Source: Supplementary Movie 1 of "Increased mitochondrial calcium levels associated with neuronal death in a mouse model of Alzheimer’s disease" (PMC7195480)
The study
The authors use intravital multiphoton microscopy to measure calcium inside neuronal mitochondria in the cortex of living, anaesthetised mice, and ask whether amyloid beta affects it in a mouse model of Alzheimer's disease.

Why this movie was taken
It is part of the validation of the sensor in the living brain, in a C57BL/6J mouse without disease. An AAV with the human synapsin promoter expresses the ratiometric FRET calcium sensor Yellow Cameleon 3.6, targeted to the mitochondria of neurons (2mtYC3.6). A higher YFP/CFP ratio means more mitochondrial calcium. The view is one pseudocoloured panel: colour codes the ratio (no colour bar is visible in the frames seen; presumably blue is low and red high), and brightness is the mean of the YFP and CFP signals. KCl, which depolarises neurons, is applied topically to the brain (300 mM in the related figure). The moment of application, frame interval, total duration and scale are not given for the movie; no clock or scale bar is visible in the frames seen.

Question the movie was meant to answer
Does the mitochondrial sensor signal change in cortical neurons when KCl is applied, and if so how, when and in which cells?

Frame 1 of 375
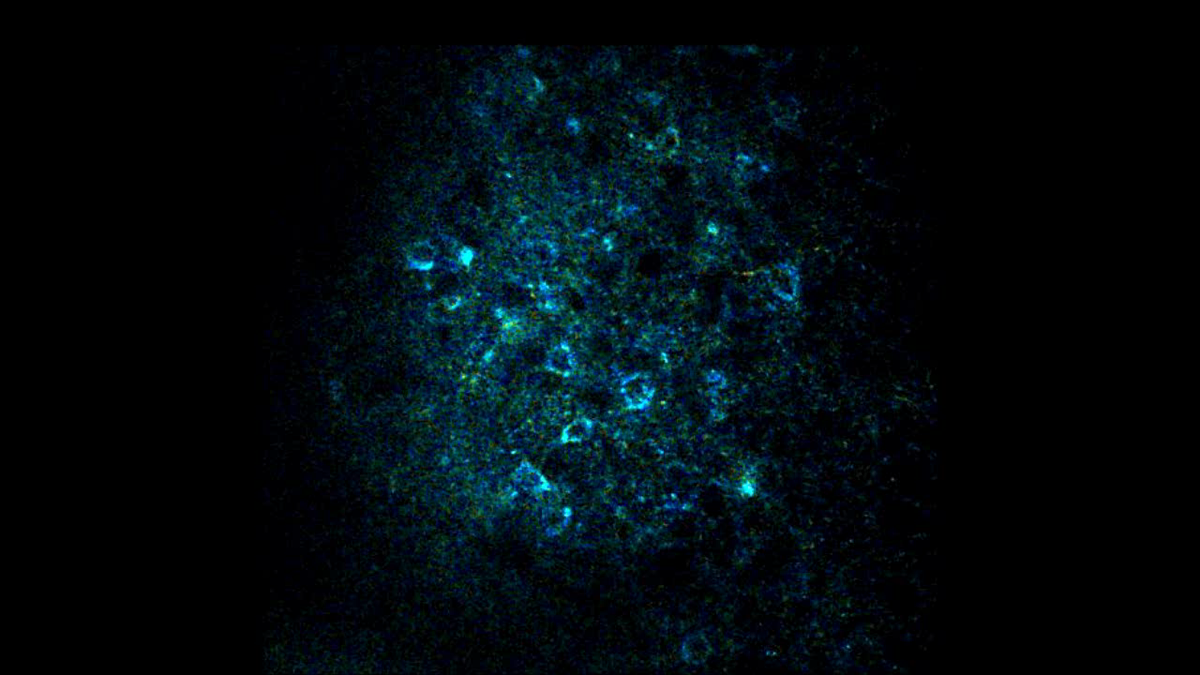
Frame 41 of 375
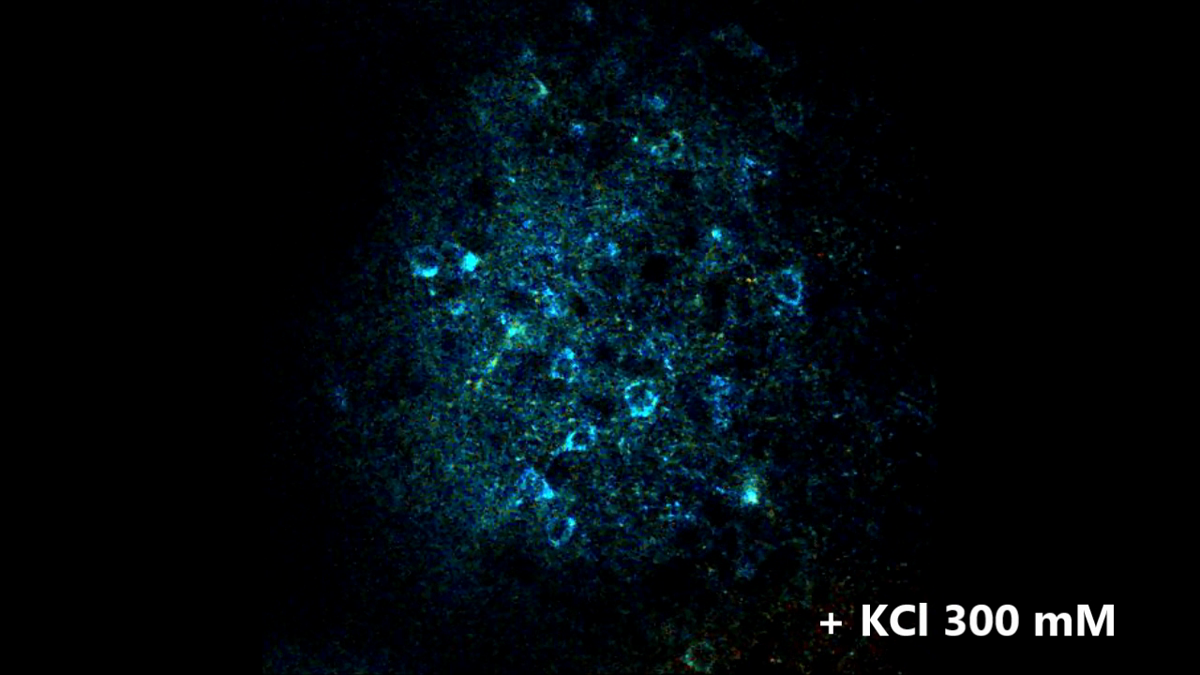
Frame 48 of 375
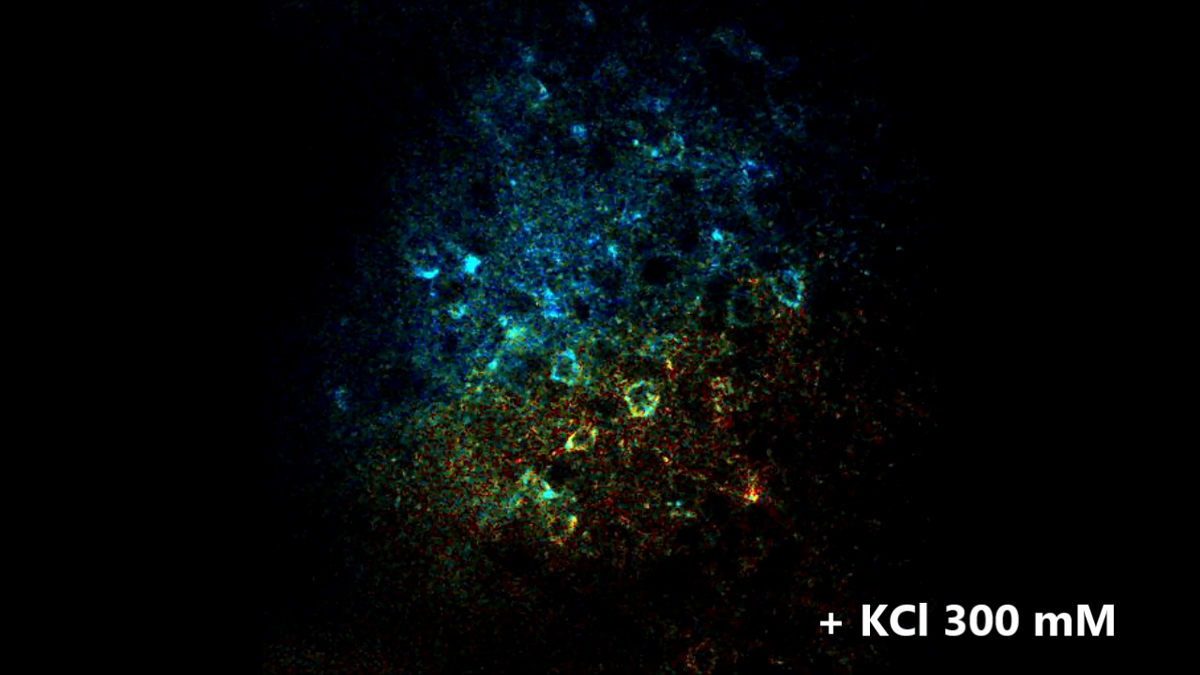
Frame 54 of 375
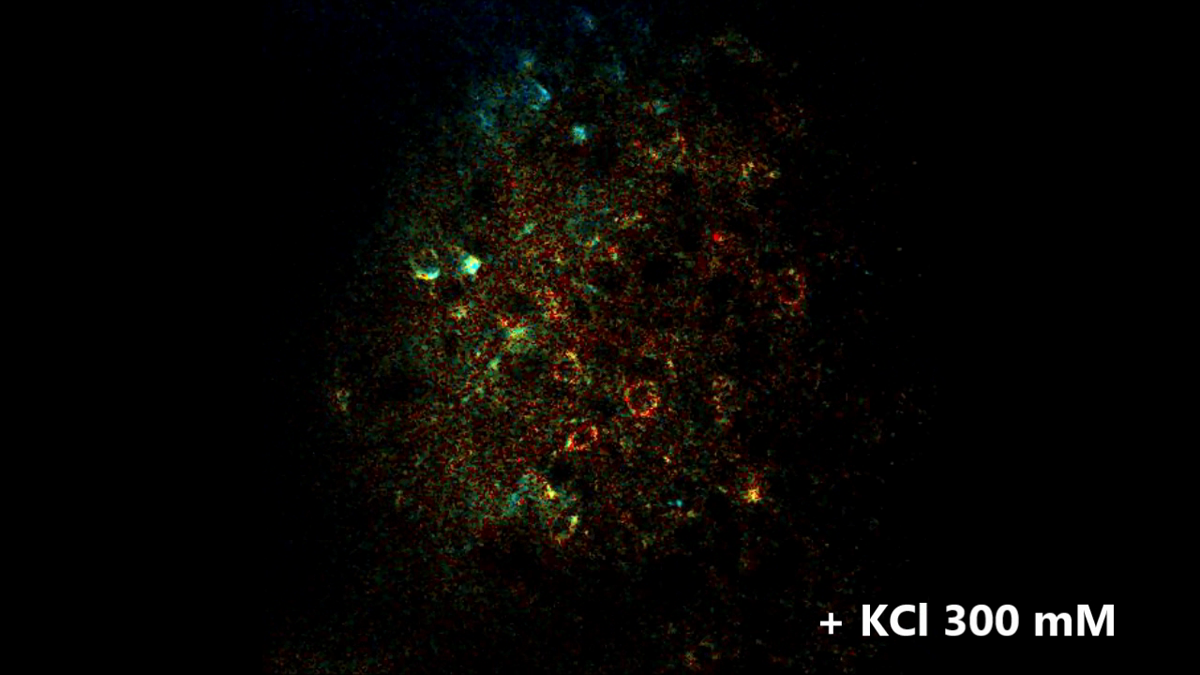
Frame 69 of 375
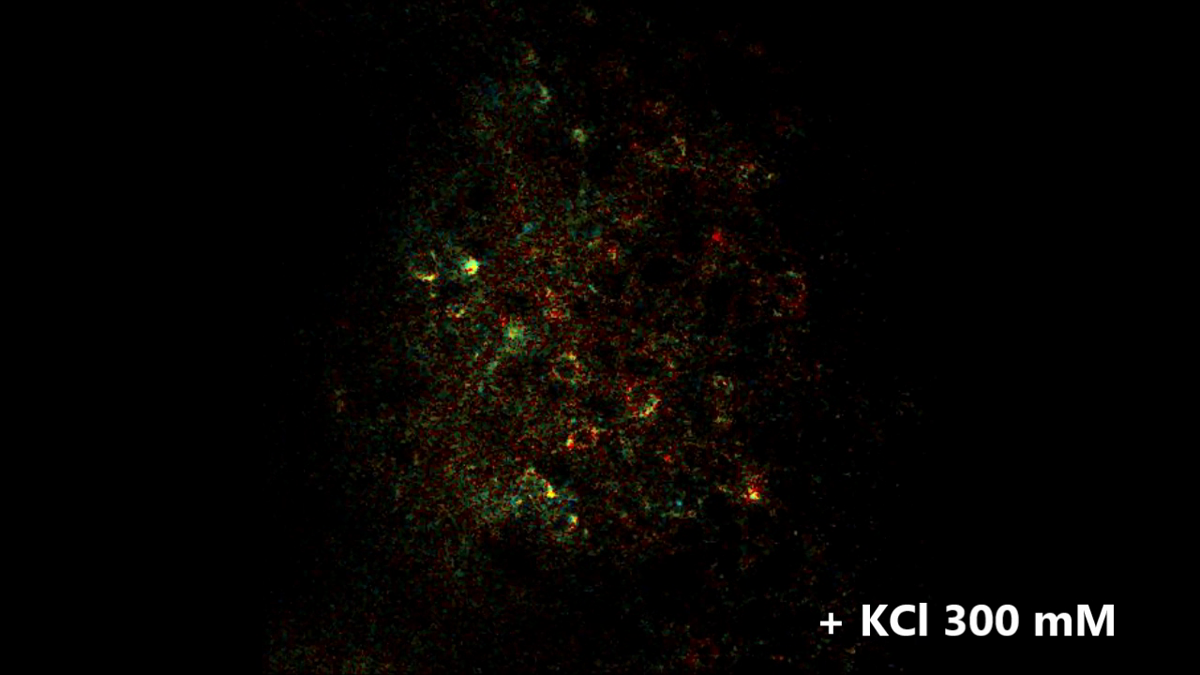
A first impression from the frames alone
Mitochondrial calcium loading crosses the cortex as a sharp oblique front. Seen: the ratio shifts first around the isolated lower soma (frame 39). An oblique border lies at mid-field at frame 48, has passed most cells at frame 54, and has left the field by frame 61. Established: concentrated KCl can trigger spreading depolarisation. Inference: the KCl stimulus behaves as a propagating event, so the response of each cell may reflect an all-or-none tissue event more than a graded dose of depolarisation. That changes how such a validation should be read. A raster scan running down the field, against the wave, would distort the apparent speed. A simultaneous rise during a scan would give a border parallel to the scan lines and would be complete in the next image. The oblique border and the residual unloaded corner at frame 54 argue against that. Potassium diffusion is not excluded with three images.

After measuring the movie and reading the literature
Potassium loads neuronal mitochondria in a moving front
In one mouse given concentrated potassium chloride on the brain, calcium in neuronal mitochondria did not rise everywhere at once: it jumped as a sharp oblique border crossing the field in roughly 10-15 seconds, probably a spreading depolarisation, though no electrical recording or blocker tested that.

The cause named by the first reader, spreading depolarisation, is untested here: there is no DC electrode, no blocker, no second dose and no second movie. What is seen is one front in one mouse.

Concentrated potassium chloride on the cortex makes neuronal mitochondria take up calcium. The movie was published to show that the sensor reports this, and it does: 66 of 66 tissue patches load. It also shows a spatial order. The file holds 50 real images. After five blue images, the lower right corner turns; next an oblique border divides the field; then only the upper left stays blue; by frame 61 all is loaded. Arrival follows position along one axis (r = -0.95, shuffles at most 0.45), and 61 of 66 patches pass with at most one intermediate image. The border is tilted about 23 degrees to the rows and partial in three images, so a raster artefact or the four-pixel drift cannot make it.

By the printed bars I estimate 18-20 um/s, or 1.1-1.2 mm/min, with 0.8-2.3 possible depending on scan direction. Brightness falls in the arrival image in 61 of 66 patches.

Spreading depolarisation is the best explanation, about 0.7. Topical KCl triggers it, and similar wavefronts occur in neuronal cytosolic calcium and redox. Against it: the apparent speed is below the published 2.5-4.7 mm/min; the second step is shorter (ratio 0.91, and 0.86-0.99 in eight other fits); and the singly fitted border widens. Diffusion from a fixed edge would slow and widen, but with tissue diffusion it needs implausibly low triggering concentrations. A film of KCl creeping over the surface is not excluded. All-or-none responses are not shown by one dose and a compressed colour scale.

Fig. 1e panel 2 prints the front, unremarked. The plotted traces climb over 25-30 s, and a five-image running mean of the movie gives nearly that ramp, better than windows of 1, 3 or 7. Smoothing is my inference; it would hide the step. The authors claimed only that the reporter works, and that stands. The amyloid results used a different stimulus.

The nearest paper opened, PMC6594042, shows a neuronal calcium front during spreading depression in living mouse cortex with a cytosolic sensor. What remains new is the mitochondrial compartment: a new case of a known kind.

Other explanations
(1) KCl film creeping over the pia and loading cells beneath, about 0.15. For: opened brain, application site and imaging depth unreported, slow apparent speed, long plateau. Against: diffusion down to the imaging plane should blur a border about 35 um wide; a steady 20 um/s film is unusual. Not excluded.
(2) Potassium diffusing from a stationary edge, about 0.09. For: second step shorter, width apparently growing. Against: a square-root law fitted to the steps needs a source 0.6 mm away or farther and triggering added K of at most 0.04 mM with tissue D 766 um2/s; free-water D gives up to 5 mM, low but less decisive. D values are general knowledge; scale and interval are estimates.
(3) Astrocyte wave, about 0.02. Speed 10-30 um/s matches, but the authors report no colocalisation with an astrocyte marker.
(4) Drift, focus, crossfade, display, about 0.02: held images, small shift, ordered hue change.
(5) Raster artefact of a simultaneous rise, about 0.01: would be parallel to the rows and partial in one image; here tilted and partial in three.

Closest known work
Nearest: PMC6594042 (opened): KCl or pinprick SD in awake mice; hSyn-jRGECO1a shows the CSD wavefront in neurons by two-photon. Same: neuronal calcium front in living mouse cortex. Differs: cytosolic sensor, remote trigger, DC shift recorded in the anaesthetised mice. Left as new: the mitochondrial compartment and a ratiometric readout.
PMC11519816 (opened): ratiometric neuronal roGFP wavefront in K-induced SD, 2.52 mm/min, with DC shift. Differs: cytosolic redox, hippocampal slice.
PMC8037646 (opened): KCl SD in mouse cortex, astrocyte Ca wave 77.5 um/s. Differs: astrocytes, faster.
PMC7393358 (opened): KCl CSD, 3.9 mm/min, blood-flow imaging.
PMC8903698 (opened): CSD-related GCaMP6s propagation in thalamus, 3.47 mm/min, blocked by MK-801.
PMC7416967 (opened): model of mitochondrial calcium in vascular muscle after CSD.
PMC7328672 (opened): same authors' commentary; the words KCl, spreading and wave are absent.
PMC11782206 (opened): CSD after brain injury, calcium imaging; passages read gave no mitochondrial result.
Ten searches showed no mitochondrial calcium front in living cortex; the search covers titles and abstracts of open papers only.

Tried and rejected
Crossfade: rejected, images are held then replaced. Drift as source of the front: rejected. Fit to image 8: uninformative, front gone. Front broadening: reported as a point against, not relied on. Constant speed: not established; ratio 0.86-0.99 in eight fits, and the two steps are partly measured in different columns. Recovery as a second wave: lower bands reach 80% earlier (images 34-35) than most upper ones (40-47), but those regions are dim and drift, so not claimed. Timing by on-screen label: rejected, first change precedes it.

